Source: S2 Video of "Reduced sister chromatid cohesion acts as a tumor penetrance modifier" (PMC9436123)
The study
The authors work with zebrafish carrying one mutant copy of esco2, a gene needed to establish cohesion between sister chromatids during S-phase. They examine chromosome segregation in live embryos and tumour formation in adults, and compare them with wild-type siblings.

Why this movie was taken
It is one of a set of single-cell recordings of mitosis in wild-type and esco2 heterozygous embryos; this one is from a heterozygote (esco2+/m), in the tail, at 24 hours post-fertilization. The embryo was injected at the one-cell stage with mRNA for H2A.F/Z-EGFP (green, DNA/chromatin) and CaaX-mCherry (red, cell membrane). It was anaesthetised, embedded in agarose and imaged on a confocal microscope with a 60x objective. Stacks of about 40 µm (slices every 3 µm per the caption, 2 µm per the methods) were taken every 2 min for up to 2 h, made into 3D projections and cropped around individual divisions. Single panel on a black background; no printed clock or scale bar.

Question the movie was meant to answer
How do the chromosomes behave as a cell in this embryo goes through mitosis, and how does the division end?

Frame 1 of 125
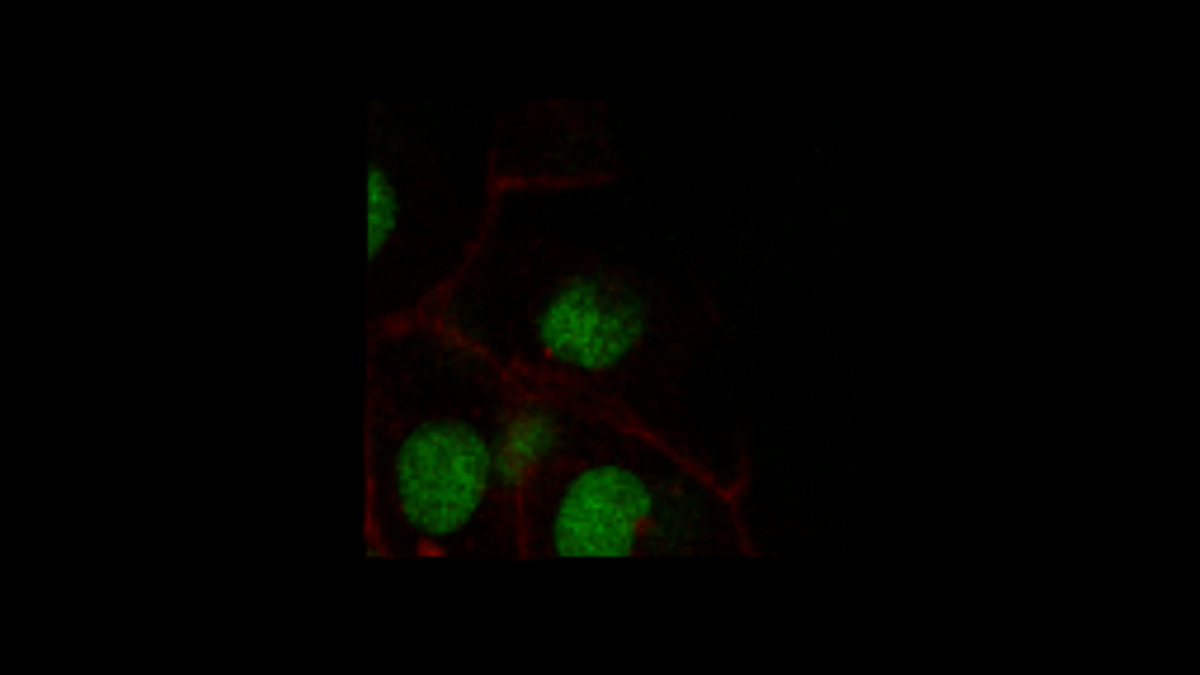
These are cells in the tail of a 24-hour zebrafish embryo, probably the thin surface epithelium given their broad polygonal outlines. CaaX-mCherry, lipid-anchored in the plasma membrane, marks the borders where neighbours meet, and H2A.F/Z-EGFP sits in nucleosomes and so reports where DNA is and how tightly it is packed.

Before a cell divides, Esco2 acetylates the cohesin subunit Smc3 during S-phase, locking cohesin around the sister chromatids. That cohesion lets sisters attach to opposite spindle poles and resist the pull until separase cuts cohesin at anaphase. This embryo has one working esco2 copy, so the test is whether that still gives enough cohesion for chromosomes to align, separate cleanly and end up in two daughters.

No cell has entered overt mitosis yet. The central cell still has one compact, rounded nucleus with no separate chromosomes, but its chromatin is coarser and more mottled than the even, smooth-edged chromatin of the two interphase nuclei below. It is probably in late G2 or early prophase, beginning to condense, although the uneven signal could partly reflect nuclear shape or depth. The fainter chromatin between the cells is probably a nucleus lying at another depth.

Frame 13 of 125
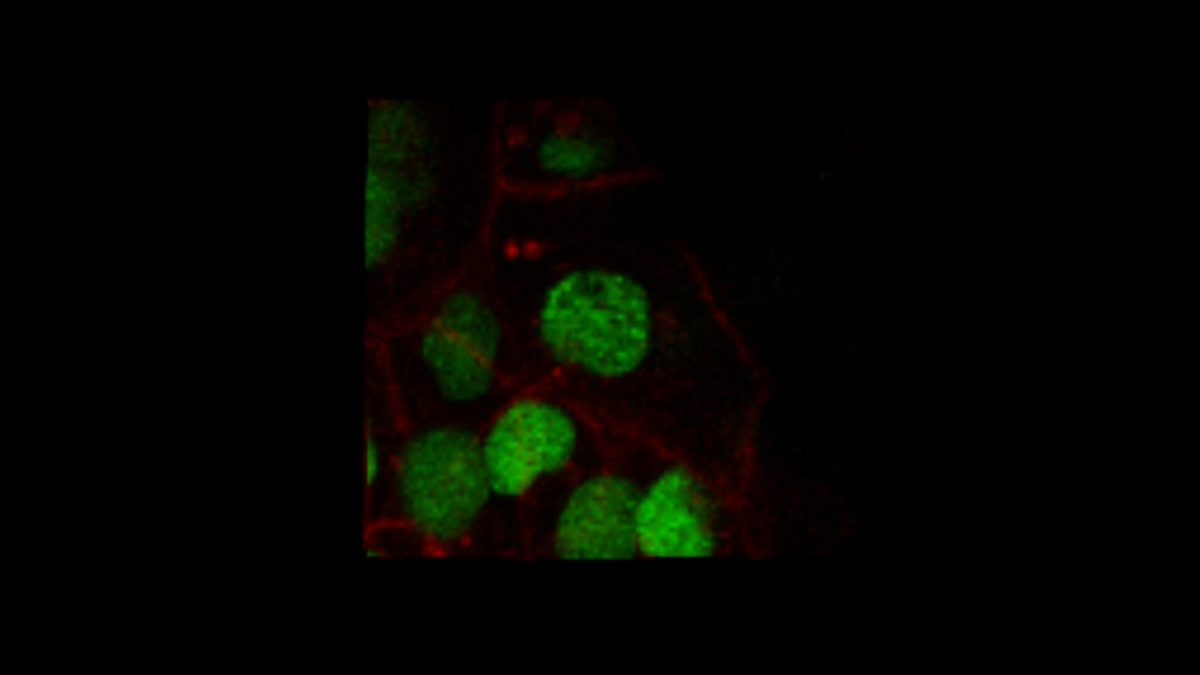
The central cell is moving further into prophase. Its chromatin has resolved from a vague mottle into a coarse network of bright strands and clumps separated by dark gaps, while neighbouring nuclei keep a finer, more even texture. This strengthens the earlier reading that condensation had begun. Condensin is probably compacting each replicated chromosome into a denser thread, with cohesin still holding the sisters together, though individual chromatids cannot be resolved here.

The chromatin stays within a sharp, rounded boundary, so the nuclear envelope is probably still intact and spindle microtubules cannot yet reach the kinetochores. A shallow dent has appeared in the nucleus's lower edge; centrosomal microtubules and dynein can indent the envelope at this stage, but that is a guess here.

The other nuclei that have appeared or brightened are most likely coming into the imaged depth, not switching on histone. One lies across a membrane border, which fits overlapping cell layers and supports the earlier idea of a nucleus at another depth.

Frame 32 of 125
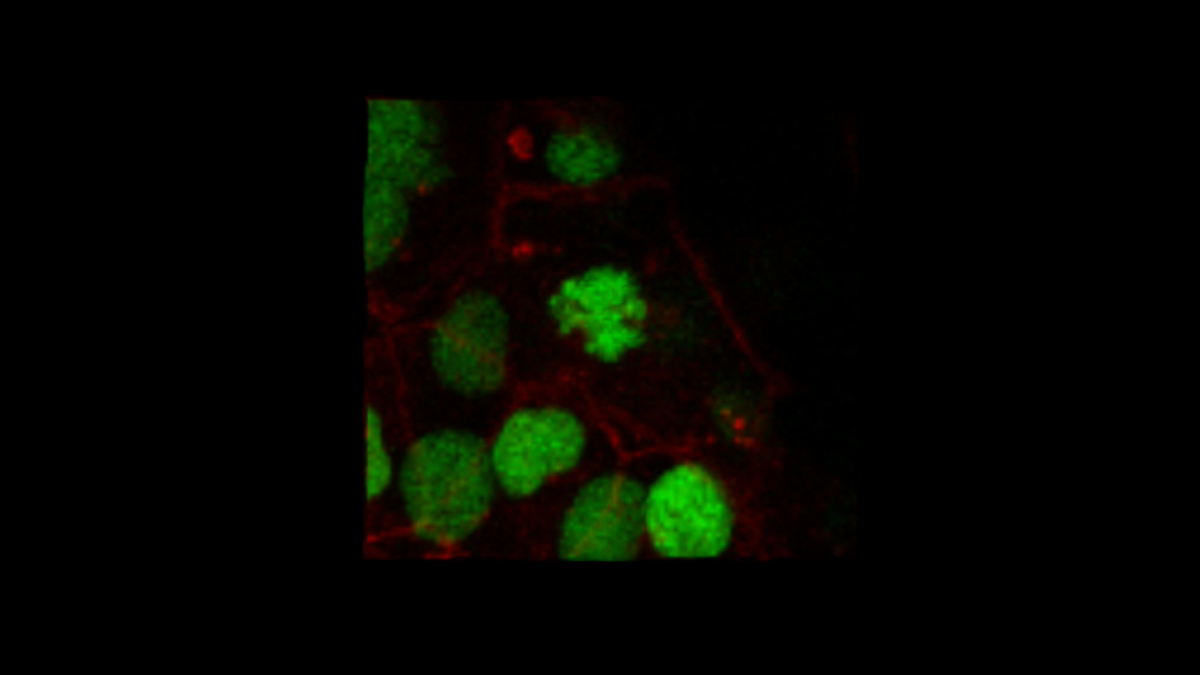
The central cell has passed from prophase into prometaphase. Its chromatin first coarsened inside a round outline, then lost that smooth edge and drew into a smaller, brighter, lobed mass with stubby chromosome arms sticking out. The envelope itself is unlabelled, but losing the rounded boundary is good evidence that it has broken down, probably through Cdk1 phosphorylating lamins and nuclear pore proteins. Microtubules can now reach the kinetochores, and their pulling, along with continued compaction, probably gathers the chromosomes inward.

The earlier dent has deepened into a notch on the same side, with faint CaaX-mCherry signal in it. This fits a centrosome pressing there, though no spindle marker confirms it.

The chromosomes are not yet aligned on a plate, which is normal this early and says nothing yet about weakened cohesion. Neighbouring nuclei remain smooth and in interphase, and the dividing cell's visible borders stay angular, without obvious rounding so far.

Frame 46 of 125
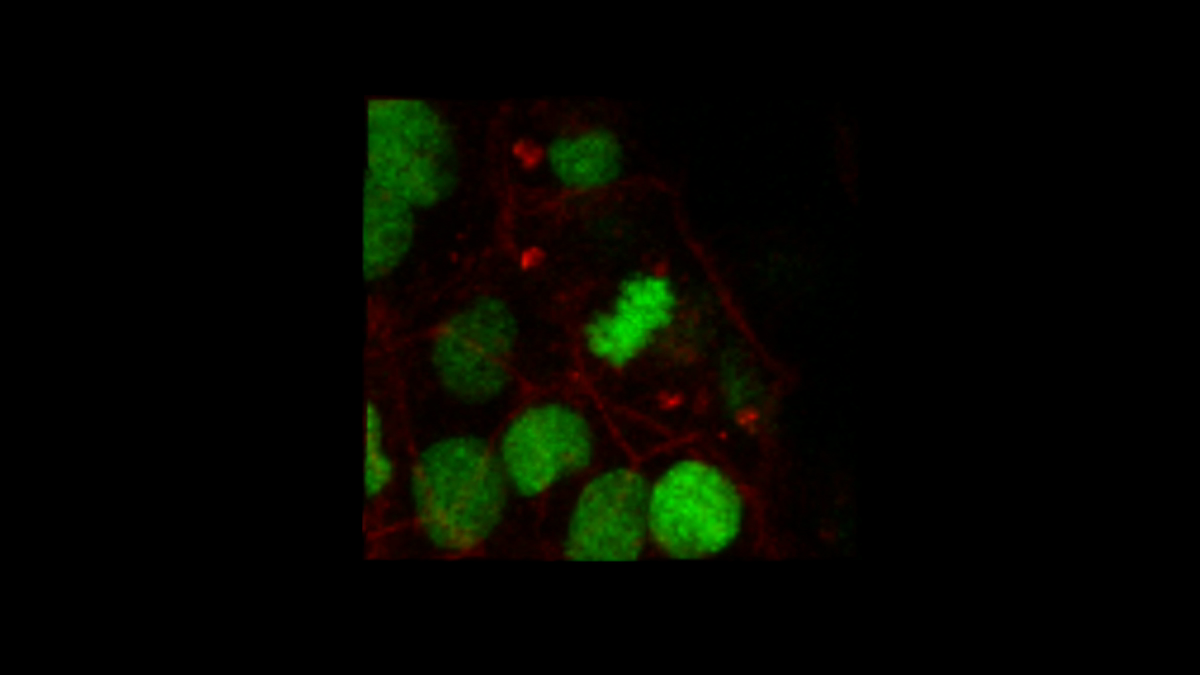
The dividing cell has carried its chromosomes through congression to a metaphase plate. The lobed prometaphase mass first closed its notch while chromosome arms still stuck out on one side, then narrowed into a bright oblique bar, the plate seen roughly edge-on. Probably kinesin motors and kinetochore microtubules brought the chromosomes to the equator, with sisters pulled toward opposite poles.

Holding a plate against that pull needs cohesion, so this argues that most sisters are still joined despite the single working esco2 copy. No chromosome is clearly stranded off the plate, though its edges are uneven and a small one could be hidden in the projection.

The plate also shifted by about a third of its own length toward the cell's outer edge, while neighbouring cells drifted only slightly and the other way, probably through cortical forces on the spindle. That edge is not the end of the tissue: a dimmer membrane outline and a trace of a nucleus lie beyond it, probably a cell curving away from the imaged depth. The spindle axis inferred from the plate runs roughly along this edge. The old notch does not lie on this axis, so its link to a centrosome remains unproven. Sisters have not visibly separated.

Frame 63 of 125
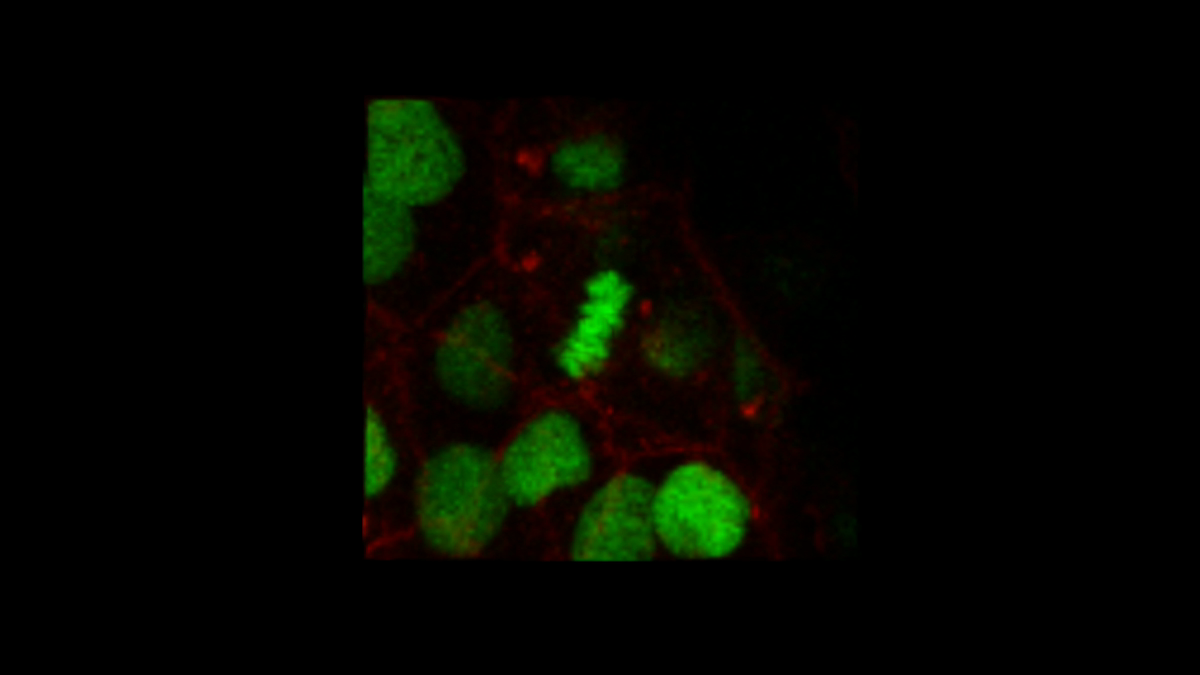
The dividing cell is still in metaphase, its spindle rocking and turning rather than pulling sisters apart. The chromosome mass first kept its oblique bar, then spread broad and irregular with arms projecting on one side, then closed again into a plate narrower than before. Either the spindle tipped, briefly showing the plate more face-on, or some chromosomes slipped off and were recaptured; the accompanying turn of about 20 degrees makes tipping at least part of the answer, probably through dynein pulling astral microtubules from the cortex. A plate that loosens and turns is not peculiar to the heterozygote, since the wild-type sibling recording shows it too.

The plate has also moved back inward, so its earlier shift toward the cell's outer edge was not a final placement. A dim, rounded, evenly textured nucleus has come into view on that side, beside the plate. It is probably an interphase nucleus at another depth, lying in the path of one future chromosome set.

Re-forming one compact plate suggests most sisters remain joined. The spindle checkpoint is probably still restraining APC/C, and so separase. At the stated 2 min per stack, about 16 min have passed since the nuclear outline was lost. The wild-type recording took about 26 min from that point to anaphase, so the wait is not visibly prolonged.

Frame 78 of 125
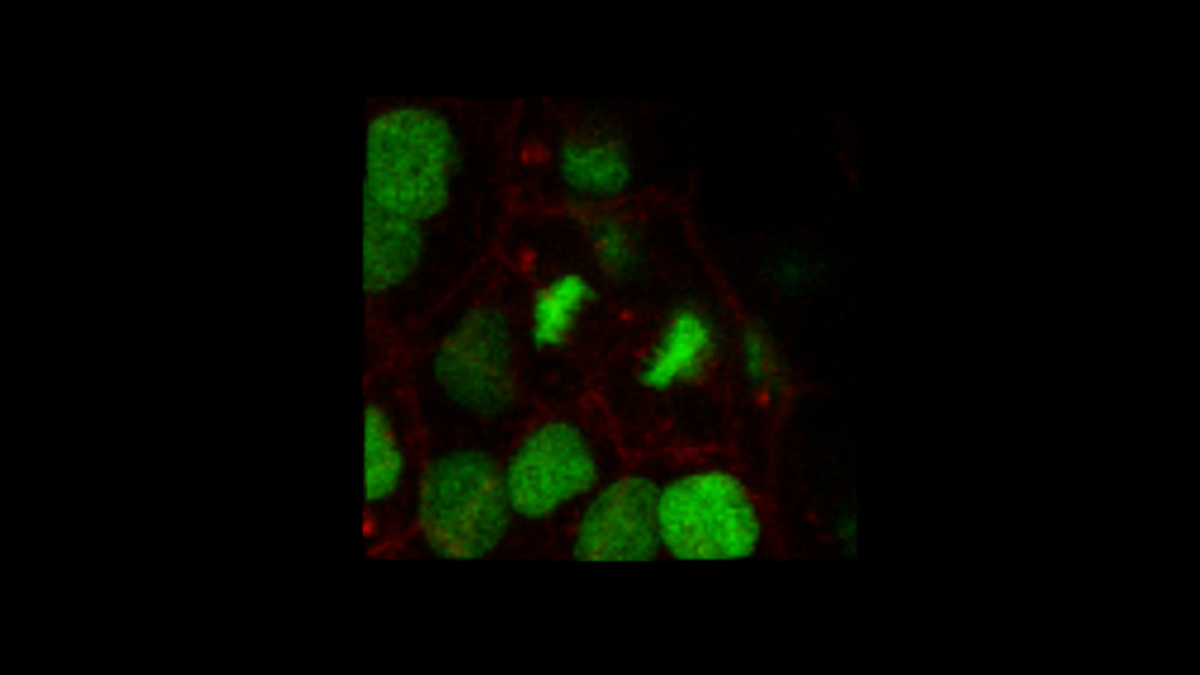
The dividing cell has gone through anaphase, and its sisters have parted into two compact sets at opposite ends of the cell. The plate widened and turned first, from spindle tipping or the start of separation, then split within about one 2 min stack, far faster than it had waited in metaphase. This implies that the checkpoint was satisfied and APC/C released separase to cut cohesin. Microtubule shortening and spindle elongation probably moved the sets apart.

The split was not clean at first. A thin chromatin bridge joined the sets, with a clump trailing behind the one nearer the cell's outer edge. One stack later the gap is clear, and the clump has probably joined that set as the tail at its inner end. Long arms, DNA tangles awaiting topoisomerase II, or a wrongly attached chromosome could each produce this, so the bridge does not by itself show weak cohesion. A strand lacking histone, or too thin to detect, could persist.

The densest parts of the two sets are similar in area, which gives no hint of a gross imbalance, though chromosomes cannot be counted. The outer set has moved over the dim interphase nucleus first seen beside the plate, whose chromatin now makes a faint halo around it. No cleavage furrow is evident in the CaaX-mCherry signal.

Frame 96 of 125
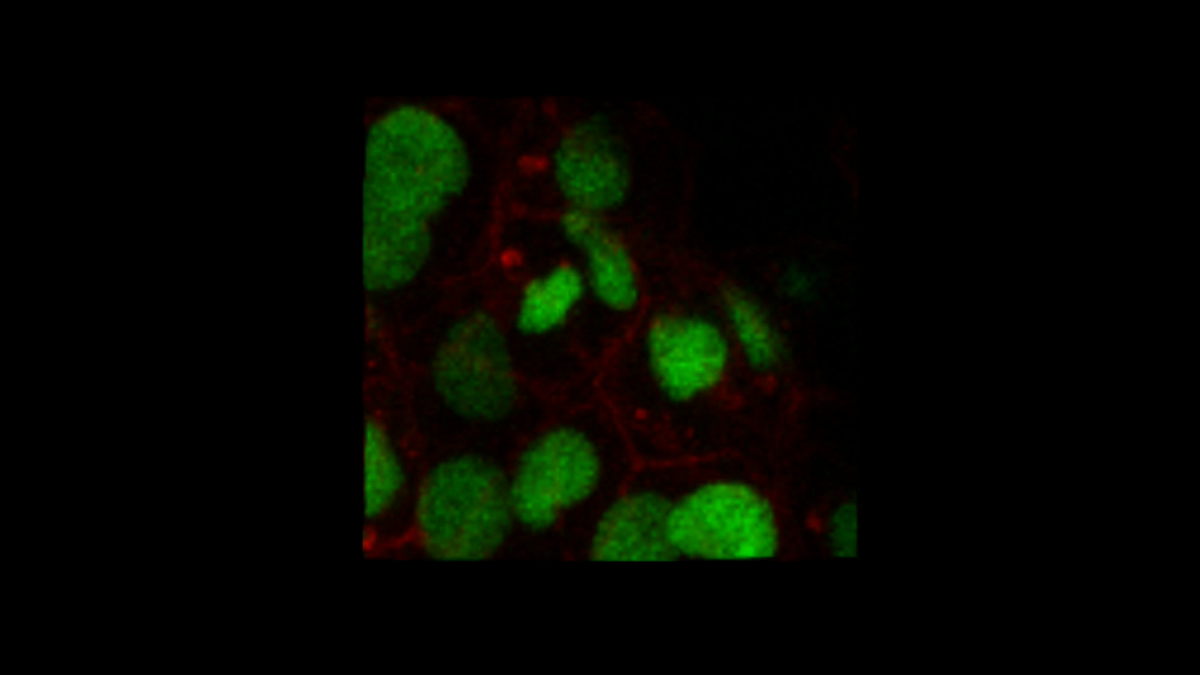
The dividing cell has entered telophase and is splitting in two. A CaaX-mCherry border, absent at first, appeared as a faint trace and then as a straight line between the chromosome sets, about 6 min after they came apart. It lies across the spindle axis and meets the older cell borders at the junction below. A contractile actomyosin ring, positioned by the anaphase spindle through RhoA, probably drew the membrane inward, though final abscission cannot be judged here.

Both daughters are probably rebuilding nuclei. The inner set has smoothed, dimmed and begun to widen, which fits chromosomes loosening as Cdk1 activity falls and an envelope re-forms and imports protein. The outer set also lost its ragged bar, but the broad round body now there cannot all be daughter chromatin. This set came to rest over an interphase nucleus, and that nucleus brightened around it, as other nearby nuclei did when they shifted into the imaged depth. Early in this interval, while both sets were still condensed, their dense parts were nearly equal in area. The apparent size difference between daughters is therefore probably due, at least in part, to the overlap, and does not show unequal chromosome number.

No bridge or separate micronucleus is visible between the daughters, so the earlier bridge seems to have resolved, although small fragments could be hidden, especially over the second nucleus. The elongated nucleus beside the inner daughter was already faintly present, so it is probably a neighbour shifting into view.

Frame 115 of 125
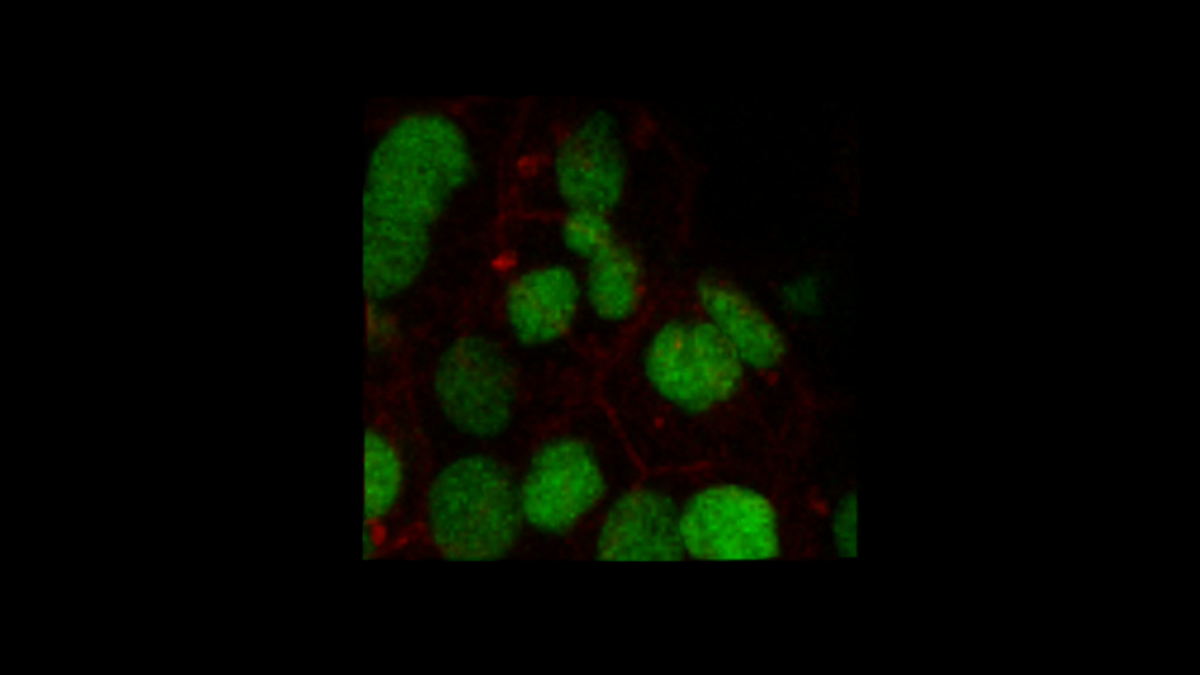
Both daughters are leaving telophase and probably entering G1, most clearly the inner one. Its nucleus has swollen by about half from a compact lobed bar into a rounded body, dimming as it grew while its total H2A.F/Z-EGFP signal stayed about the same. The same chromatin is therefore being spread through a larger volume, which fits unpacking as the re-formed envelope imports protein, although the envelope itself is unlabelled.

The body on the outer side is harder to read. It has lost the last trace of the dense chromosome bar, so the outer daughter's chromatin has probably loosened too. Its outline has become heart-shaped, with a notch, membrane-marker spots in or over it, and a dim knob on the opposite edge. Two overlapping nuclei, the daughter and the interphase nucleus it came to rest over, would give such an outline. A single indented nucleus with Golgi or endosomes pressing there is also possible. The knob could be an edge of the second nucleus, a nuclear lobe or a micronucleus. Its size therefore cannot be compared with the inner nucleus.

The new border between the daughters is still present but broader, probably tilting in depth, so cytokinesis has not visibly regressed; abscission cannot be confirmed. No bridge or clearly detached micronucleus is evident, supporting resolution of the anaphase bridge, but this does not rule out a small chromosome-number error. The elongated neighbour beside the inner daughter looks two-lobed, either a constricted nucleus or two overlapping ones, with no sign of mitotic condensation.

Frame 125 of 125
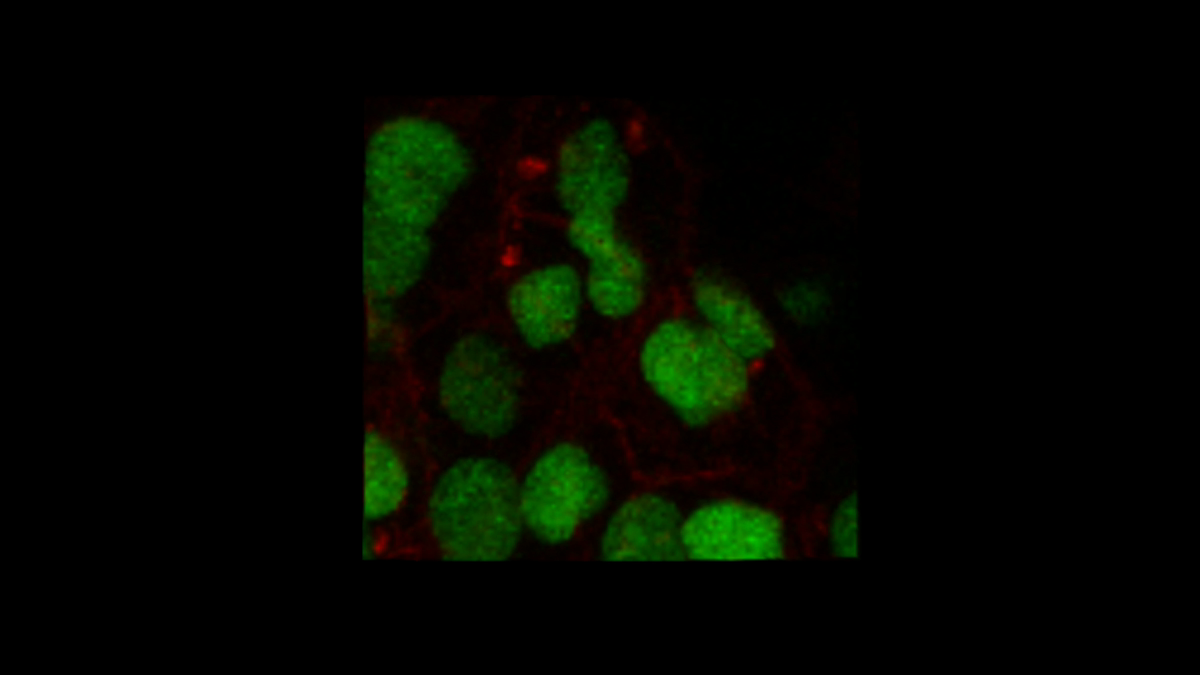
The two daughters are settling into early interphase, probably G1. The inner nucleus has barely grown, so most of its re-expansion was already done. The body on the outer side has widened, and a brighter part and a dimmer shoulder now lie side by side in it. This fits the outer daughter's nucleus and the second interphase nucleus sliding apart in the projection, though which part is which cannot be told. Its notch has mostly filled and the CaaX-mCherry spots over it faded, so the notch was a passing feature of shape or overlap.

The dim knob on the lower edge persists and stands out more clearly. It may be an edge of the overlapped nucleus or a nuclear lobe; a micronucleus touching the main nucleus is possible but unproven.

The membrane laid down between the daughters is now a broad, faint band, probably because it tilts through the depth of the stack. The crisp line below it is not the new border: it was there before cytokinesis and is where the outer daughter meets older neighbours. The faint band remains and the nuclei have not converged, so cytokinesis appears to hold. This heterozygous cell thus ends with two daughters and no visible bridge, despite the untidy anaphase. One division cannot show how often errors occur, or whether reduced Esco2 caused the bridge.

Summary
Cohesin holds replicated sister chromatids together until the spindle has attached them to opposite poles; separase then cuts it. In this esco2 heterozygote, with one working copy of the gene that establishes that cohesion, one tail cell went through a whole mitosis. Its chromatin was already mottled at frame 1 and condensed into strands by frame 13. The smooth nuclear outline was lost between frames 22 and 27, implying envelope breakdown. A plate had formed by frame 46, loosened and turned, then re-formed tightly by frame 63. Sisters were parting at frame 73, with a thin bridge and a trailing clump, and the gap was clear by frame 78. A CaaX-mCherry border lay between the daughters by frame 87; the inner nucleus then swelled through frame 115 and changed little to frame 125, probably in G1. Each stack is held for several frames, so the 125 frames contain only 28 time points, about 54 min at the stated 2 min per stack. Envelope loss to anaphase then took about 20 min, and anaphase to the new border about 6 min, give or take a stack or two.

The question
The chromosomes condensed, congressed, held a plate and separated into two sets, and the cell ended as two daughters on either side of a new border. Segregation was untidy: a bridge and trailing clump at frame 73 cleared by frame 78. The movie answers the question partly. Frames 46 and 63 show alignment clearly, frame 73 the bridge, frame 78 two sets with dense parts of similar area, and frame 87 the new border. Progress was not visibly delayed: the wild-type sibling recording took about 26 min from envelope loss to anaphase, and earlier work gives a wild-type mean of 21 min from envelope breakdown to re-formation, against 80 min for scattered cells without working Esco2 [PMC4527282]. That study saw no errors in 11 wild-type divisions, so the bridge is worth noting, but one division cannot tie it to reduced Esco2. Chromosome number, abscission and a hidden micronucleus remain open.

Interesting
1. The metaphase plate moved, turned and briefly broadened before anaphase (frames 46–63). Cortical dynein may have been rocking the spindle, or weakly held chromosomes may have slipped and been recaptured. The wild-type recording shows a similar loosening, so this need not reflect reduced Esco2. I am confident of the movement, not its cause. Labelling spindle poles and kinetochores, with dynein inhibition, would separate these.

2. The outer daughter's nucleus looks much larger than the inner one from frame 92, but probably not because it got more chromatin. Its chromosome set landed over a dim interphase nucleus visible beside the plate at frame 63, and the two then merged in the projection; the condensed sets had nearly equal dense areas at frame 82. Confidence in the overlap is high, in equal chromosome number low. Single optical slices, volume measurements and chromosome FISH would test it.

3. A dim knob sits on the lower edge of the outer body from about frame 101 to the end, perhaps an edge of the overlapped nucleus, a lobe, or a micronucleus derived from the trailing clump. Confidence is low. Single optical slices, an envelope marker and longer tracking would distinguish them; a centromere marker could show whether a micronucleus held a whole chromosome.

